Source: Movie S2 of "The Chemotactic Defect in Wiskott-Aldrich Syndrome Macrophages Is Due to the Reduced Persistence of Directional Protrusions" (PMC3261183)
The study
The authors examine what Wiskott-Aldrich syndrome protein (WASp), which promotes actin nucleation, does when macrophages respond to the chemoattractant CSF-1. They compare mouse RAW/LR5 monocyte/macrophage lines (control shRNA, WASp knockdown, and knockdown cells expressing a phospho-deficient WASp, Y291F) and primary bone marrow-derived macrophages with and without WASp.

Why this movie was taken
It shows the WASp-knockdown (shWASp) RAW/LR5 cells in the micropipette assay; companion movies show the control and Y291F cells. Cells were serum-starved overnight, then a micropipette filled with 10 nM CSF-1 was brought in, with pressure (17 hPa) driving the flow. Single panel, phase-contrast, 20× objective; no fluorescent marker. According to the methods, images were taken every 5 s for 6 min, with about 1 min of baseline before the micropipette was inserted; 72 frames fit this. No clock or scale bar is printed; the pixel size is not given. Playback is 7 frames per second.

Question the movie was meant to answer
How do the edges and shape of macrophages with reduced WASp behave before and after a local source of CSF-1 is introduced, where and when do any changes occur, and how do they develop over time?

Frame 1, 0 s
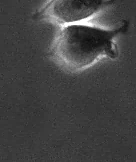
These are two adherent macrophages of the RAW/LR5 line with reduced WASp, one lying whole in the open and the other pressed against it. Macrophages sense CSF-1 through the receptor tyrosine kinase CSF-1R. In work on other macrophages, its signalling runs through PI3K and Rho-family GTPases to WAVE2 and WASp, which switch on the Arp2/3 complex; the branched actin it nucleates pushes the membrane out as ruffles and lamellipodia. WASp, activated by Cdc42 and tyrosine phosphorylation, is particularly linked to podosomes and directional migration. A local CSF-1 source will test whether the remaining machinery, WAVE2 included, can still start a protrusion, aim it at the source and sustain it.

For now the cells are at starved baseline, with no micropipette in view. The whole cell is already asymmetric: its thick body, dark in phase contrast, tapers at one end into a short knobbed process and a small looped fold of membrane, possibly a retraction tail and a ruffle. The opposite margin is broad and rounded, with a diffuse fringe that may be thin lamella, although the phase halo blurs the true edge there. Whether any edge is advancing cannot be judged from one frame.

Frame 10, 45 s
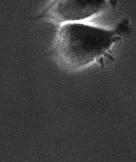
Even at starved baseline, with no micropipette in view, the WASp-reduced cell keeps remodelling its edge, but only around its tapered end. The looped fold breaks up within about 20 s into separate spikes and folds. New ones arise progressively further along the adjoining free margin, one briefly curling into a small loop at 35-40 s before reopening as short projections. The knobbed process meanwhile widens into a fan-shaped tip, so my suggestion of a retraction tail now looks less likely; this end is actively protrusive.

The folds change shape every 5-10 s, but single ones can still be followed for 20-30 s or more. That fits actin-driven ruffling, probably with WAVE2–Arp2/3 or residual WASp nucleating filaments; the spikes could be filopodia or ruffles seen edge-on, which phase contrast cannot separate. The cell body and broad opposite margin barely shift, so this activity is not moving the cell. The later CSF-1 response must therefore be judged against an existing, already polarised level of ruffling.

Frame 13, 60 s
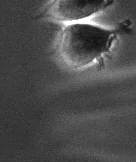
The WASp-reduced cell is still running its baseline ruffling cycle as the stimulus arrives: at 60 s broad blurred bands cross the open space beside its free margin, most likely the out-of-focus micropipette coming in. When CSF-1 first reaches the membrane cannot be seen, and no new protrusion toward that space has formed yet.

The changes before this are therefore spontaneous. The fold projecting beside the tapered end swings back by 50 s and then lies along the cell edge, as expected of a ruffle that lifts without firm adhesion and is carried rearward, probably by retrograde actin flow. Of the neighbouring spikes, one shortens and fades while the other persists and becomes a paired projection, and the fan-shaped process tip rounds into a small loop. The edge thus assembles and dismantles protrusions without net advance. The broad margin looks more sharply outlined, but shifting phase contrast could explain that as well as slight retraction.

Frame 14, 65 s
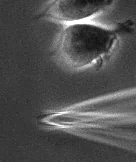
The WASp-reduced cell now faces a local CSF-1 source but has not visibly answered it. The micropipette tip is in focus about one cell length from the free margin, closest to the broad, rounded side rather than to the tapered end that was already ruffling. This makes a useful test: a guided response should raise protrusion on the quiet side, whereas a merely stimulated one could just amplify the existing ruffles.

For now only the baseline cycle continues. The paired projection bends over into a small loop against the margin, and the rounded process tip opens into a fork, much as similar structures did before the pipette arrived. CSF-1 still has to reach the cell, and CSF-1R must then signal to Rac, Cdc42 and the actin nucleators, so no response yet says nothing about the knockdown. The broad margin looks diffuse again, so its sharper outline at 60 s was probably optical rather than retraction.

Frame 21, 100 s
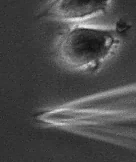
About 40 s after the CSF-1 source appeared, the WASp-reduced cell is reshaping more of its surface but has not extended toward the pipette tip. The broad margin on that side stays diffuse and almost stationary. Ruffling continues on the old active side: a second projection beside the existing one appears at 70–75 s and is gone by 90 s, while the first thickens, then shrinks. The free margin beside them creeps slightly outward by 95-100 s. The fold near the tapered end bows into a rim around a phase-bright patch by 90–95 s, perhaps a cup-like dorsal ruffle. In starved macrophages CSF-1 rapidly induces marginal ruffles that can form cups and macropinosomes (PMC4310286), but no closure is visible here.

The clearest new change is at the cell-cell contact. From about 80 s the shared bright boundary splits, and by 100 s both edges have drawn apart, the neighbour's about as far as this cell's. Contractility or weakened adhesion in both cells could do this. A short process at the contact corner darkens at 70-80 s, coils by 90 s and fades; a similar smudge was there at 55 s, so it need not be a CSF-1 response, and which cell made it is unclear. CSF-1 may be stimulating actin turnover without orienting it, but baseline ruffling leaves that unproven.

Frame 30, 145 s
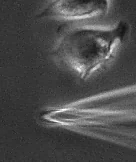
The WASp-reduced cell now makes its first sustained outward movement since CSF-1 arrived: its pipette-facing margin draws out from a curve into a blunt point. Scattered ruffling comes first, with several phase-bright folds crowding beside the tapered end at 110-120 s. The small projection on the free margin shifts along the edge toward the pipette-facing side, and the margin around it is already moving out by 110-115 s. By 140-145 s long ridges flank a definite point, which has gained about a fifth of the cell's depth, while a broad fold rises beside the tapered end.

The dark body also shrinks and pales from about 105 s, suggesting that the cell is thinning, although a slight focus shift could contribute. The contact edge keeps drawing away from the neighbour.

CSF-1R signalling to Rac and WAVE2-Arp2/3, perhaps with residual WASp, could drive the advance. The knockdown cell therefore probably can protrude in response to CSF-1, about 45-50 s after the source came into focus. The point nevertheless grows from an already active site and heads toward the pipette shaft, some 25-30 degrees off the direction of the tip, whose facing margin has not yet moved. Guidance therefore remains unproven.

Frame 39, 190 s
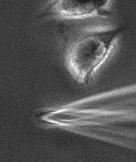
The WASp-reduced cell pushes its point to its furthest extent, turns part of it toward the CSF-1 source, and then begins to give it up. Between 145 and 170 s the point advances about as far again as it had before. Its flank facing the pipette tip, still until now, also moves out, and the end broadens into a thin rim at 165-175 s. This is the cell's best-directed protrusion so far, as expected if residual WASp and WAVE2-Arp2/3 can still answer the gradient with branched actin. It stalls at about 175 s, and by 190 s the tip-facing flank has started to draw back.

The rest of the cell reorganises around this axis. The diffuse fringe of the broad margin withdraws, most clearly between 150 and 175 s, the contact edge moves further from the neighbour, and the dark centre of the body shifts toward the point as it goes on paling. The outline gains little net area, so this is a change of shape more than spreading. RhoA and myosin II contraction, or lost adhesion, probably pulls in the sides. The dark knob at the tapered end dwindles to a thin strand, and the free-margin folds merge into one smooth ridge, leaving a point on the pipette side and a tail opposite.

A dark process has re-formed at the contact corner and coils at 160-180 s. The neighbour also puts out a curled projection from about 175 s, into the gap rather than toward the pipette.

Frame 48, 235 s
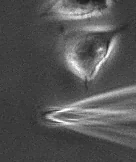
The WASp-reduced cell loses the broad, tip-facing part of its protrusion and replaces it with a narrow process. The flank toward the pipette tip keeps drawing back until about 225 s, which sharpens the point into a V. From the point itself a dark stub grows out gradually from 195 s, thickens by 215-220 s, then narrows to a strand that reaches furthest around 230 s and is slightly shorter at 235 s. The body behind it does not follow. A second spike beside the point at 215-225 s is gone by 230 s.

Such a switch would follow if the branched network of the rim was not held by adhesion while filament assembly went on at the point. The strand could be a filopodium, perhaps bundled by formins or Ena/VASP; in other macrophages Cdc42 supports filopodia and the sensing of CSF-1 gradients (PMC5483887). A thin ruffle seen edge-on would look similar. The process first leans toward the pipette shaft, then straightens and shifts toward the tip side, so steering is possible but unproven.

The phase-bright patch near the tapered end condenses to a spot, possibly a collapsing ruffle or macropinosome, while the neighbour's curled projection flattens away by about 215 s.

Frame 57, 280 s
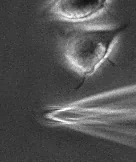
The WASp-reduced cell keeps rebuilding thin processes and begins to bend one toward the CSF-1 source, but its body does not follow. The process at the point shortens and fades by 240-250 s, regrows by 260 s, then swings over the next 20 s until its outer part curves toward the pipette tip. Meanwhile the point behind it draws back slightly and blunts.

This is a second hint of steering, after the rim that turned toward the tip, but now in a much thinner structure, probably built by residual actin nucleation and filament bundling in a filopodium or edge-on ruffle. Fluid drawn along by the pipette flow could also bend a loose process. A second one sprouts from the free margin at 240 s, peaks around 265-270 s and then thins; it points away from the tip, so protrusion is not confined to the source-facing side.

The phase-bright spot reopens into an upright fold, weakening my macropinosome suggestion, while the tail strand holds its length. The neighbour briefly raises fine spikes at one corner around 270 s, and from about 255 s its edge starts to move back toward this cell, narrowing the gap between them.

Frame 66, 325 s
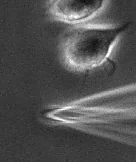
The WASp-reduced cell loses its pipette-facing front. The point collapses into a smooth arc within about 15 s, between 275 and 290 s, bringing the margin back to roughly where it stood before it advanced. The process that had curved toward the tip shortens until about 310 s and is only a faint remnant by 320-325 s. The hint of steering at 280 s was therefore never consolidated into an advance. Without adhesion and a broad branched-actin network behind it, the protrusion could readily be pulled back by retrograde flow and cortical tension. In other myeloid cells WASp with WIP links actin assembly to integrin adhesion and persistent protrusions (PMC3037472), so reduced WASp could explain the collapse, but that needs the control cells.

The upright fold shrinks away by 310-320 s as the body darkens and rounds, consistent with the cell thickening again, though focus may contribute. The tail strand persists and lengthens slightly, so the cell keeps a rear but not a stable front. On the other side the gap to the neighbour goes on narrowing, and the two bright edges are nearly touching by 325 s.

Actin assembly has not shut down: the free-margin process dwindles to a stub around 300-310 s, then re-extends and curls into a hook by 325 s. This recalls the baseline loops, so it need not be a CSF-1 response.

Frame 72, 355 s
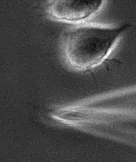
The WASp-reduced cell ends still building thin processes without turning them into an advancing front. From the pipette-facing margin a fine strand lengthens mainly from 340 s and reaches furthest at 350 s. It may be the faint remnant regrown or a new strand, because its base lies a little further along the margin toward the tapered end. It leans toward the pipette shaft rather than the tip, and its fading at 355 s coincides with a focus change, so retraction is uncertain.

Meanwhile the free-margin hook unbends by 340 s, then splits into two diverging prongs by 345-355 s, one pointing away from the tip. Such a thin, long strand best fits a filopodium, probably built by formins or Ena/VASP, whereas the fork could be a folding ruffle.

The smooth margin and tail barely move, but the contact with the neighbour closes: by about 340 s their bright edges have merged again along part of their length. With front, contact and dark body all close to their starting state, the earlier reshaping was largely reversible. After nearly five minutes of exposure, actin assembly persists without a broad, stable lamellipodium. Whether reduced WASp causes this requires the control and Y291F movies.

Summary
CSF-1 acts through CSF-1R, which in other macrophages signals to Rac and Cdc42, and through WAVE2 and WASp to Arp2/3, whose branched actin pushes the membrane outward. This movie tests what the WASp-reduced cell can still do. At starved baseline (0-60 s) it already ruffled around its tapered end, reshaping folds and spikes every 5-10 s without advancing. The pipette was in focus by 65 s. By 100 s the contact with the neighbour had split, both edges drawing back. The pipette-facing margin moved out from about 110 s, formed a blunt point by 145 s and reached furthest at 165-175 s, when a thin rim also turned toward the tip. The broad margin withdrew meanwhile. The rim drew back by 225 s, and thin processes took its place; one grew from 195 s and, after shrinking and regrowing, curved toward the tip at 280 s. The front collapsed to its starting position at 275-290 s, and the contact closed again by about 340 s, though fine strands still formed up to 350 s. The cell could thus protrude toward the source but did not hold the protrusion, and showed no net migration.

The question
The movie answers it largely for this one cell. Before CSF-1, edge activity was confined to the tapered end and adjoining free margin (0-60 s). Afterward, the main change was advance of the pipette-facing side (from about 110 s, furthest at 165-175 s), first toward the shaft and then partly toward the tip, followed by loss of the rim (180-225 s), successive thin processes (195-280 s) and rapid collapse of the front (275-290 s). Protrusions also arose away from the source, so orientation was weak. The timing and location suggest that CSF-1 contributed, but spontaneous ruffling and flow are not excluded. In the companion control movie, the cell nearest the tip began ruffling about a minute after the pipette came into focus, moved its front toward the tip by about 200-210 s and still held it there at the end. The contrast points to persistence rather than initiation as the defect, which fits the link between WASp, adhesion and lasting protrusions in other myeloid cells (PMC3037472). But it compares single cells, and the control's pipette was much closer.

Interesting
1. The cell-cell boundary split at about 80-100 s, stayed open while the front was out, and closed again by about 340 s, after the front had collapsed. CSF-1 may trigger contraction or weaken adhesion in both cells; pipette flow could also contribute. The separation and closure are clear, their cause uncertain. Test with buffer-filled pipettes, CSF-1R inhibition and myosin II inhibition.

2. A phase-bright patch formed beside the tapered end at about 90 s, broke up by 160-180 s, condensed to a spot by 235 s, reopened as an upright fold by 280 s and was gone by 320 s. It could be a recurring dorsal ruffle or a failed macropinocytic cup, and may not be one structure throughout. Confidence is low; image F-actin and a membrane marker in 3D with fluorescent dextran.

3. As the rim was lost, protrusion shifted from folds to thin strands, while the knobbed process opposite narrowed to a tail. Actin may have moved from branched sheets to bundles under higher tension, leaving polarity without a stable front. The shape change is clear, the mechanism speculative. Test with live F-actin, Arp2/3 and myosin II reporters, formin inhibition, and WASp re-expression.

